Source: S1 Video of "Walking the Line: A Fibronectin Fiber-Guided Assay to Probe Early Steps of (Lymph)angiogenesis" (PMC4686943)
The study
The authors coat microcarrier beads with a confluent layer of endothelial cells, place them on single, manually pulled fibronectin fibers lying on a transparent silicone sheet, and film the cells. They use the assay to study how fibrillar matrix and the growth factors VEGF-A and VEGF-C affect the behaviour of lymphatic and blood vascular endothelial cells.

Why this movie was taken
It is part of the basic live description of the assay with human dermal lymphatic endothelial cells (LEC). One LEC-coated gelatin-covered dextran bead (the large round object) sits on one fiber (the thin horizontal line). The sheet is passivated with albumin unless otherwise stated. Cells and fiber are unlabelled; this is phase contrast, 10x objective, a single panel. Filming followed a 6 h incubation at 37°C, one frame every 10 min, best-focused of four planes. The printed clock is hours:minutes, 00:00 to 39:50. Scale bar 50 µm. The caption does not state growth factor treatment; another legend suggests no VEGF-A.

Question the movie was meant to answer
What do the cells on the bead do over time, do any leave it, and if so where and in what manner do they move?

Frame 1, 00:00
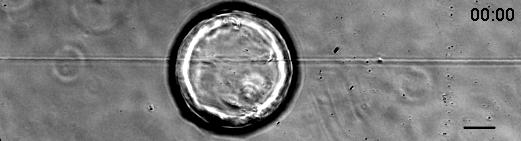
Lymphatic endothelial cells wrap this gelatin-covered bead as a sheet, a stand-in for the quiet lining of a lymphatic vessel, and the fibronectin fiber beneath offers them a single adhesive track outward. In endothelial monolayers generally, VE-cadherin junctions hold neighbours together while integrins grip the matrix. To leave, a cell must extend a protrusion, form new adhesions, probably through fibronectin-binding integrins such as α5β1, and pull with actomyosin while loosening or keeping its ties to followers. Albumin on the silicone should deny a foothold elsewhere, so the assay asks whether fibrillar matrix alone can draw cells out, and whether they go singly or as a connected sprout.

After the 6 h incubation, the cells still appear confined to the bead: the fiber runs bare on both sides, with only a small speck on it, and no cell is spread on the surrounding sheet. Uneven, textured relief across the bead and along its rim fits a layer of flattened cells, though the bead's strong refraction hides individual borders and the contact with the fiber. A fine curved line in the dark rim at the lower left could be a thin cell edge or an optical effect. Cells may already be adhering to the fiber underneath, but none has visibly advanced along it.

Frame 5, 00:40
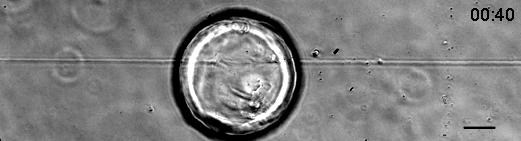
The lymphatic endothelial layer is active, but no cell has left the bead. The whole bead shifts about 9 µm sideways and along the fiber, almost all of it between 00:20 and 00:40, measured against specks on the sheet. Over the same period, the relief in the lower part of the coat changes and the fiber's outline beneath the bead becomes more sharply kinked on the left side. Cells on the underside have probably gripped fibronectin and are pulling through actomyosin. Because the bead is only loosely held, traction can tug or roll it before any cell advances. Passive settling or fluid drift could also move it, and refraction through the bead may exaggerate the kink.

Outside the bead, the fiber carries no protrusion. The small round body now beside it on the right is probably drifting debris or a loose, dead cell: similar bodies appear at scattered positions from one time point to the next, unlike a crawling cell tracking along the fiber.

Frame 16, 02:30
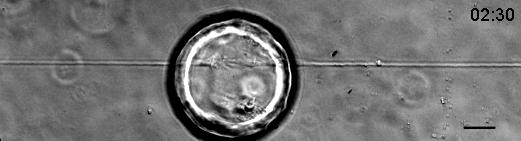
The lymphatic endothelial cells keep remodelling their coat and probably pulling on the fiber, but none has left the bead. The long ridge low in the layer shifts toward the lower rim, thickens around 01:20–01:40, then breaks up, while the fine ruffle-like folds beside it fade by 02:30. This turnover within tens of minutes fits living cells extending, folding and retracting their edges, probably through Rac-driven actin assembly and myosin contraction, although a small focus change could soften some relief. The rim also grows more scalloped, suggesting that individual cells are bulging or contracting unevenly.

Mostly after 01:40, the bead creeps about 5 µm leftward along the fiber relative to specks on the sheet. Traction on fibronectin beneath it could cause this, but passive rolling remains possible. Granular texture flickers near the right-hand fiber crossing around 02:10 without becoming a protrusion. The round body beside the fiber is gone by 01:00, supporting loose debris over a migrating cell.

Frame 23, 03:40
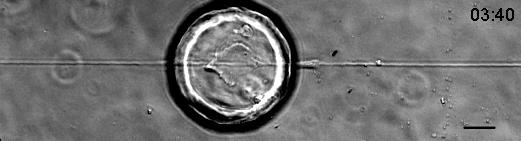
A lymphatic endothelial cell has probably begun to leave the bead, using the fibronectin fiber as its track. The fiber beside the right rim thickens faintly around 03:00, bears a small bulge by 03:20–03:30, and by 03:40 carries a tapered protrusion reaching roughly 30 µm out. It hugs the fiber, and no cell spreads onto the sheet, as expected if integrins find ligand only there. Actin polymerization probably pushes the tip forward while new adhesions anchor it. No cell body has emerged, and the left side stays bare.

Seen through the bead, an edge arches away from the fiber from 03:20, and a second, jagged edge appears on the other side by 03:40. These could be cells spreading around the fiber or a gap opening in the coat; sharper focus may add contrast. Between 03:30 and 03:40 the bead jumps about 10 µm across the fiber, perhaps as traction built up or an attachment released. That sideways move would not by itself expose the protrusion.

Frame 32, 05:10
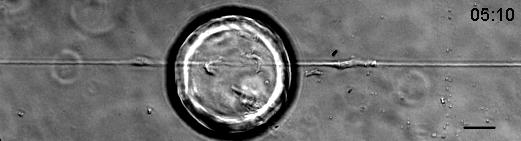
A lymphatic endothelial cell has now left the bead, confirming the departure suspected at 03:40, and it advances along the fibronectin. From 04:00 to 04:20 its wedge-shaped front spreads beside the right rim; by 04:40 its body is clear, and by 05:10 it is a slim spindle about 80 µm out. From 04:40 it moves at roughly 1 µm/min, fast for endothelium, probably because the narrow track confines actin-driven protrusion to one axis. No following cell body is visible, although a hair-thin tail could hide along the fiber.

On the left, another cell reaches nearly 90 µm along the fiber by 04:40, then mostly retracts by 05:00, as if adhesions near the tip failed. By 05:10 a small thickening sits apart from the rim, either an emerging cell or a protrusion's tip on a thin stalk.

Beneath the bead, the arched edges have broken into two curved remnants near the fiber, fitting rearrangement of the coat. After 04:20 the bead shifts across the fiber again, perhaps from changing traction.

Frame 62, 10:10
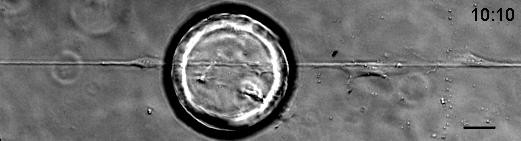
The lymphatic endothelial cells now behave differently on the two sides. On the right, the leader's body bows off the fiber by about 20 µm around 06:10–06:50, its edges still drawn toward the fiber, so the strict fiber-only spreading noted at 03:40 no longer holds. Cells may be depositing their own matrix or finding incomplete albumin cover. The leader regains the fiber by 07:10, stretches, and from 08:30 advances at roughly 1.2 µm/min to about 280 µm from the rim. A second cell, its nucleus just outside the rim by 08:00–08:30, follows about 160 µm behind at 10:10, with a lamella on the sheet. It probably came from the bead, though division of the first cannot be excluded. No continuous bridge is visible, but both cells head the same way, and the authors' S11 caption calls this outgrowth collective: loose following rather than a joined sprout.

On the left, a cell sends a protrusion up to about 125 µm along the fiber while its body stays at the rim. Its body pulls free after 08:20 and by 09:00 lies about 105 µm out, bare fiber behind it. It then runs back at roughly 1.4 µm/min, to about 25 µm from the rim at 10:10, probably by repolarizing. The coat keeps folding.

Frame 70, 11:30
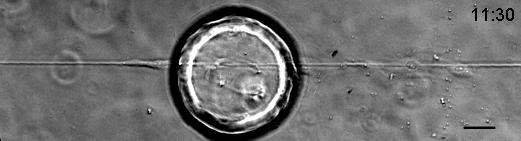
The lymphatic endothelial pair on the right closes up: the leader halts while the follower keeps coming. At 10:20 both are compact, high-contrast spindles, as if the follower's lamella had been pulled in and the leader's rear had contracted. By 10:50 the follower has advanced about 60 µm, then it holds at about 180 µm from the rim; the leader slips back about 20 µm to about 250 µm. Their spacing falls from roughly 160 to 75 µm, so distance between loosely grouped cells changes even while they share a direction. Between 10:50 and 11:30 both fade to thin outlines around oval patches, probably nuclei, which fits flattening over fiber and sheet; focus drift could add to the fading. No bridge to the bead or firm contact between them is visible.

On the left, the cell withdraws to the rim by 10:50–11:00, then re-extends about 70 µm by 11:30, so it is still probing. The bead creeps roughly 10 µm rightward, much of it by 10:40 during that withdrawal, perhaps as leftward traction eased, though rolling is possible. The coat's folds keep rearranging around the fiber.

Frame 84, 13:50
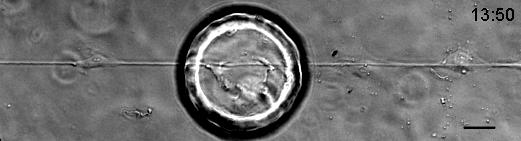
The lymphatic endothelial cell on the left makes a second excursion. Its body edges out from 11:40 to about 50 µm by 12:20, then runs outward at about 1.5 µm/min between 12:40 and 13:30, leaving a bare stretch of fiber behind it and reaching nearly 150 µm from the rim. Release of rear adhesions or junctions probably let it go. By 13:50 its nucleus has already moved about 20 µm back toward the bead, so it is reversing rather than committed. The bead creeps about 10 µm rightward after 12:40, perhaps as leftward tension eases.

On the right, the leader resumes from about 12:00 at roughly 1.2 µm/min and reaches the field edge around 13:00–13:30. The follower averages nearer 0.6 µm/min while fanning onto the sheet, as if off-fiber adhesion slows it. A third cell, its nucleus just outside the rim at 12:00, joins the train as a thin, flattened patch and lies roughly 70 µm out by 13:10.

Beneath the bead, jagged edges sharpen from 12:40 into a contour around an area below the fiber, either spreading cell margins or a gap in the thinning coat.

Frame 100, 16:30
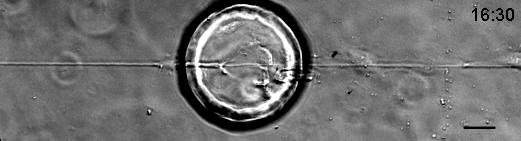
The lymphatic endothelial cell on the left returns to the bead, alone and by the same track. It runs back along the fiber at roughly 1.5 µm/min until 14:40, then slows, reaching the rim by 15:40; by 16:30 only a small remnant shows outside. The fibronectin is therefore a two-way track here, with the cell probably repolarizing as Rac activity shifts to its former rear.

On the right, cells continue outward in a train. The follower swings from one side of the fiber to the other, then contracts into a bright spindle by 15:40 and reaches the field edge by 16:00–16:30, trailing a long tail. The third cell, thin and flat, keeps migrating at roughly 0.7 µm/min, its nucleus about 185 µm from the rim by 16:30. A fourth cell appears beside the rim from 14:50, fans onto the sheet by 15:10 and contracts into a spindle about 65 µm out at 15:50, then flattens again.

Beneath the bead, the lower jagged edge vanishes by 14:20, while an arched edge spreads away above the fiber. Between 16:20 and 16:30 the bead jumps about 16 µm across the fiber, but the arch's fork stays put, favouring cell margins anchored to fiber or sheet over a gap in the coat.

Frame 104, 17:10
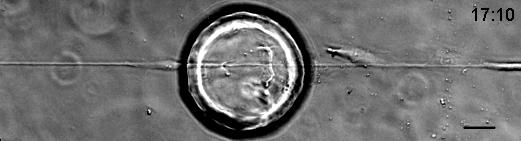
A lymphatic endothelial cell is probing outward again on the left. Its granular body sits at the rim, and by 17:10 a tapered protrusion reaches roughly 75 µm along the fiber. Protrusion can precede any body movement, so it is not yet a departure. Between 17:00 and 17:10 the bead moves about 11 µm back across the fiber, reversing much of its last jump, perhaps from a shift in traction or release of an attachment.

On the right, the fourth cell contracts into a compact, high-contrast body by 16:50, then lengthens obliquely back toward the bead, one end near the fiber and the other on the sheet at a dark particle, again showing that albumin does not fully exclude adhesion. Well ahead of it, the third cell continues outward as a faint, spread outline, its nucleus about 215 µm from the rim at 17:10 and just off the fiber. The follower lies mostly beyond the field edge and its trailing tail shortens outward, as expected of a cell withdrawing its rear.

Beneath the bead, the arched edge straightens and continues across the fiber while spiky folds near the rim fade, fitting a cell margin remodelling over fiber and sheet.

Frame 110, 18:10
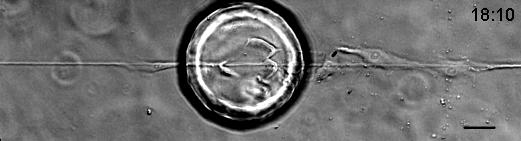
Lymphatic endothelial cells on the right now form a spaced line along the fiber rather than a single pair. The third cell slows, throws up a pointed, fan-shaped lamella at 17:40 and by 18:10 has its nucleus close to the fiber roughly 220 µm from the rim; beyond it, the tail of the follower still reaches in from the field edge. The fourth cell flattens, then re-extends from 17:50, one end near the dark particle and a long process along the fiber toward the third. Their thin ends approach or overlap, but a junction cannot be confirmed. Beside the rim, another thin margin fans onto the sheet, probably from the coat or a fifth cell. Close spacing with a shared outward heading would fit loose collective outgrowth, in which contacts may form and break.

On the left, the protrusion repeatedly shortens and re-extends without departure.

Beneath the bead, a diagonal edge lengthens until 17:50, then breaks up. Between 18:00 and 18:10 the bead jumps about 14 µm across the fiber, to the place it held around 16:30, while the fork stays on the fiber. The bead thus rocks between two rest positions over cell margins that remain anchored.

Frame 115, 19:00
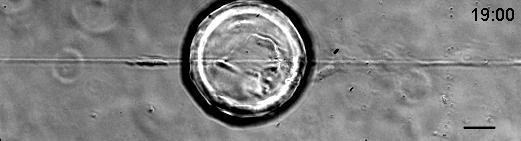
The lymphatic endothelial cell on the left now brings its body clear of the bead, going beyond the probing seen at 18:10. Its protrusion thickens by 18:20. By 18:40 a compact, high-contrast body has its near end about 30 µm from the rim, fades almost to nothing at 18:50, then reappears as a roughly 65 µm spindle at 19:00, slightly nearer the bead. This alternation probably reflects rounds of flattening and actomyosin contraction rather than steady migration, and a thin tether could still span the apparently bare gap.

On the right, the fourth cell loses its bright process beside the dark particle by 18:30, probably as its oblique extension retracts or flattens. It and the third cell fade to thin outlines, fitting spreading over the sheet, though softer focus contributes. Even so, both nuclei move outward by nearly the same amount, about 25 µm in 50 minutes, keeping roughly 125 µm apart, as in a loosely coordinated train. The margin beside the rim persists.

Beneath the bead, the arch fragments around 18:40 and a broader edge appears by 19:00. The fork's lower arm shortens by 18:50, then lengthens into a straight oblique ridge, fitting rapid retraction and re-extension of cell margins around the fiber.

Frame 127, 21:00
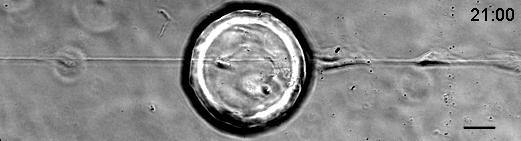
The lymphatic endothelial cell on the left now leaves the bead, although its earlier return warns against calling this permanent. It stays flat and faint until 19:40 and contracts into a visible body at 20:00. It then moves outward at roughly 1.5 µm/min, leaving bare fiber behind, and by 21:00 lies about 180 µm from the rim as a faint, textured patch. This fits a front adhering to fibronectin while the rear detaches.

On the right, the third cell reaches the outer part of the field, fanning out and contracting there between 20:00 and 20:20. The fourth follows at about 0.5 µm/min; by 21:00 it is a high-contrast spindle with a small lamella about 180 µm from the rim. These identities are probable, since both cells are faint around 19:30. Beside the bead, the flat margin draws into two bright processes by 21:00, the longer reaching about 85 µm, probably as actomyosin tension gathers it toward the fiber.

Beneath the bead, the arch fades after 19:40 and material nearby rounds into a compact body, perhaps a rounded cell or fold. After 20:50 the bead shifts about 9 µm across the fiber as the processes tighten, perhaps pulled by them.

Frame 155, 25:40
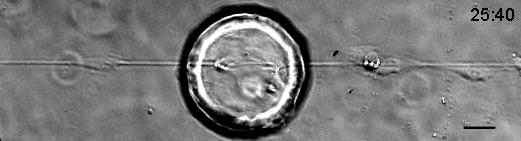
The lymphatic endothelial cells gathered beside the bead on the right now detach and move outward. The two processes flatten over the sheet by 21:50, and by 23:20 bare fiber separates the rim from them; two nucleated outlines lie on the sheet, so probably two more cells have left the coat. At 23:10 one contracts into a spindle on the fiber, at 23:20 it is ragged and granular, and from 23:30 a compact refractile cluster sits in its place. This suggests that a cell has rounded and may be dying, although debris drifting past at 23:30 could have lodged there. The cluster lies about 95 µm from the rim by 25:40; continued spreading around it argues against the whole group dying.

The fourth cell, farther out, contracts, then moves outward at about 0.4 µm/min until 24:10, before flattening with one end off the fiber.

On the left, the emigrant pauses and lengthens along the fiber. After 23:20 it moves back to about 120 µm from the rim, a slow reversal that probably reflects weakened front-rear polarity. A round body clings to the rim there from 21:50 to 23:20, probably a rounded coat cell or debris.

Beneath the bead, the fork persists while nearby folds rearrange, fitting a coat still partly anchored there.

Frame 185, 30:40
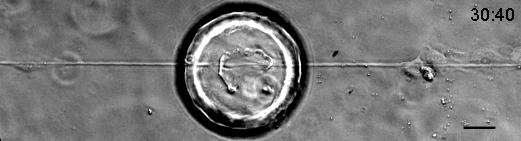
The lymphatic endothelial cells already off the bead travel farther away, and none visibly replaces them beside it. On the left, the emigrant abandons its return soon after 25:40, then alternates between a granular spindle and flattening as it moves outward. By 30:40 it is about 250 µm from the rim, averaging roughly 0.4 µm/min, which fits repeated front extension and rear release.

On the right, a thin lamella still reaches almost back to the rim at 26:30–26:50. It contracts into a high-contrast tail by 28:10 and is gathered behind the refractile cluster by 29:00. The cluster, stationary until about 27:20, then advances roughly 85 µm. From 28:40 two spread cells flank it, one behind and one ahead, and all three move outward together. It ends beside the fiber, which favours passive cargo attached to living cells, though a stressed cell remains possible. The fourth cell flattens and holds its place farther out.

Beneath the bead, a ridge grows from the fork after 28:10, and by 30:40 a beaded arch crosses the fiber. The bead creeps about 9 µm leftward while the fork stays put, again favouring anchored cell margins.

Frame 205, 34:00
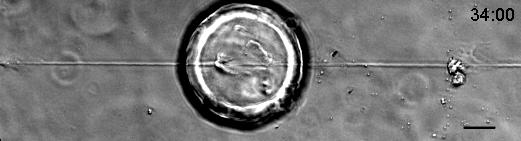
The lymphatic endothelial cells around the refractile cluster collapse abruptly on the right. The cluster swings to the sheet side of the fiber and drifts slightly back by 32:50, while the trailing cell thins to a taper and the cell ahead keeps a clear nucleus. Ten minutes later the cluster has jumped about 45 µm outward, a second coarsely granular body sits beside it with bleb-like beads between, and most of the flat outline is gone. Sudden contraction of stretched cells could snap the cluster forward, and blebbing would fit apoptosis, but which cell rounded and whether it died are not shown. A thin lamella persists nearby. The fourth cell fans onto the sheet, then leaves the field by about 32:30.

Another cell probably leaves the bead on the right. A bright protrusion emerges along the fiber at 33:30, broadens at 33:40, and by 33:50–34:00 lies as a thin patch with bright granules just outside the rim, having flattened rather than retracted. The bead shifts several micrometres across the fiber over the same minutes. The fork's lower arm retracts by 31:50 and the arch breaks up, then partly re-forms, so the remaining coat is motile.

On the left, the emigrant alternately contracts and flattens near the field edge.

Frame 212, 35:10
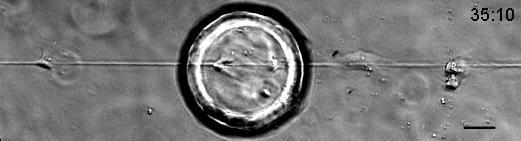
Lymphatic endothelial cells are still leaving and reversing. On the right, the cell that flattened beside the rim carries its two bright granules outward: thin material at 34:10 gathers into a fan by 34:40 and a low spindle about 75 µm from the rim by 35:10. It lies along the fiber but bulges onto the sheet.

On the left, a cell, probably the emigrant, turns back from the field edge after 34:20. It moves inward at nearly 1 µm/min, contracting into a compact body about 210 µm from the rim, which fits repolarization on a two-way track.

The refractile pair stays put while the thin lamella beside it draws in to a smooth small body. This fits either retraction of a living cell or continued collapse.

Beneath the bead, the arch shifts outward and condenses into a jagged edge across the fiber by 34:40. The bead then shifts about 10 µm across the fiber, perhaps from changing traction.

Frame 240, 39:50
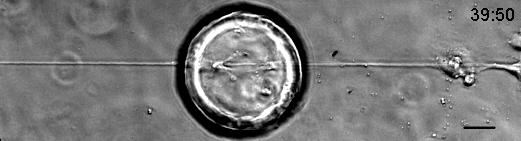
Lymphatic endothelial cells still travel both ways along the fibronectin. The left emigrant flattens and hesitates until 37:30, then runs inward at about 1.6 µm/min, its body roughly 65 µm from the rim by 39:00 and at the rim by 39:30. By 39:50 the fiber there is bare, so it has probably rejoined the coat.

On the right, the recent departure contracts, flattens around 37:30 and moves outward at roughly 0.5 µm/min. By 39:50 a granular cell, probably this one, is pressed against the nearer refractile body, with material reaching the second; engulfment is possible but unproven. Before that, the two bodies had moved apart and stayed round, without spreading, which favours dying cells or debris over a recovering cell. Beyond them, a cell enters from the field edge by about 37:00, stretches along the fiber and anchors there with branched processes, while another appears on the sheet.

Beneath the bead, the jagged edge loops and straightens while the fork holds, so the remaining coat stays motile. Over the movie, a lone cell on the left shuttles out and back, whereas cells on the right leave one after another in a loose, mostly outward train. Fibronectin guides both, though sheet contact shows guidance is incomplete.

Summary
Lymphatic endothelial cells coat the bead, and the fibronectin fiber gives them an adhesive track outward. Probably, integrins grip it while actin pushes the front and myosin draws up the rear. For over two hours the coat only remodels, as the bead shifts slightly. A first protrusion appears on the right at 03:20–03:40, and by 05:10 its cell has left. A second follows from about 08:10, a third from 12:00 and a fourth from 14:50, forming a loose train whose members reach the field edge in turn; probably two more leave between 21:00 and 23:20, and another at 33:30. On the left, a cell makes repeated excursions: to about 105 µm at 09:00 and back by 10:50, to nearly 150 µm at 13:30 and back by 15:40, then from about 20:00 beyond 250 µm, with probable return by 39:30. Cells alternate between contraction and flattening, with runs near 1–1.5 µm/min and slower drift near 0.5 µm/min. Many also spread onto the sheet. Beneath the bead, cell margins remodel to the end.

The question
The movie answers this largely. Cells clearly leave: 05:10 shows the first on the fiber, and 21:00 shows emigrants on both sides. They move mainly along the fibronectin by extension, contraction and pauses. On the left, one cell at a time shuttles out and back (09:00, 13:50, 39:50). On the right, successive cells head mostly outward, with changing gaps and occasional overlap (10:10, 11:30, 18:10) but no continuous sprout to the bead; the authors' S11 caption classes this as collective outgrowth. Guidance is strong but incomplete, since cells also reach onto the sheet (06:40, 17:10, 25:40). Exact numbers, identities after about 19:30, junctions and thin tethers stay uncertain because cells flatten, cross the field edge and lack labels. One bead without controls cannot show what fibronectin or VEGF contributes.

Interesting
First, the two sides differ in persistence. The lone left cell reverses repeatedly, while the right-hand train keeps mostly outward, as in the authors' companion movies of single (S6) and collective (S7) outgrowth. Neighbours may stabilise polarity through contact, or the coat may attract or tether a lone cell. The pattern is clear on this one bead, the cause unknown. Labelled VE-cadherin and a Rac sensor, with and without VEGF-C, could test this.

Second, cells spread onto albumin-coated silicone from about 06:10. They may deposit their own matrix, or the coating may be incomplete. Spreading is clear, cause unknown. Fibronectin staining beneath cells, blocking integrin α5β1, or stronger passivation would help distinguish these.

Third, a refractile cluster forms at 23:20–23:30 where a cell had just contracted, moves outward between two cells, and is joined by a second round body between 32:50 and 33:00. It could be a dying cell, or debris being carried; by 39:50 another cell is pressed against it. I am confident of the association but not of death or engulfment. Caspase and membrane-integrity dyes, plus confocal imaging of labelled membranes, could decide.

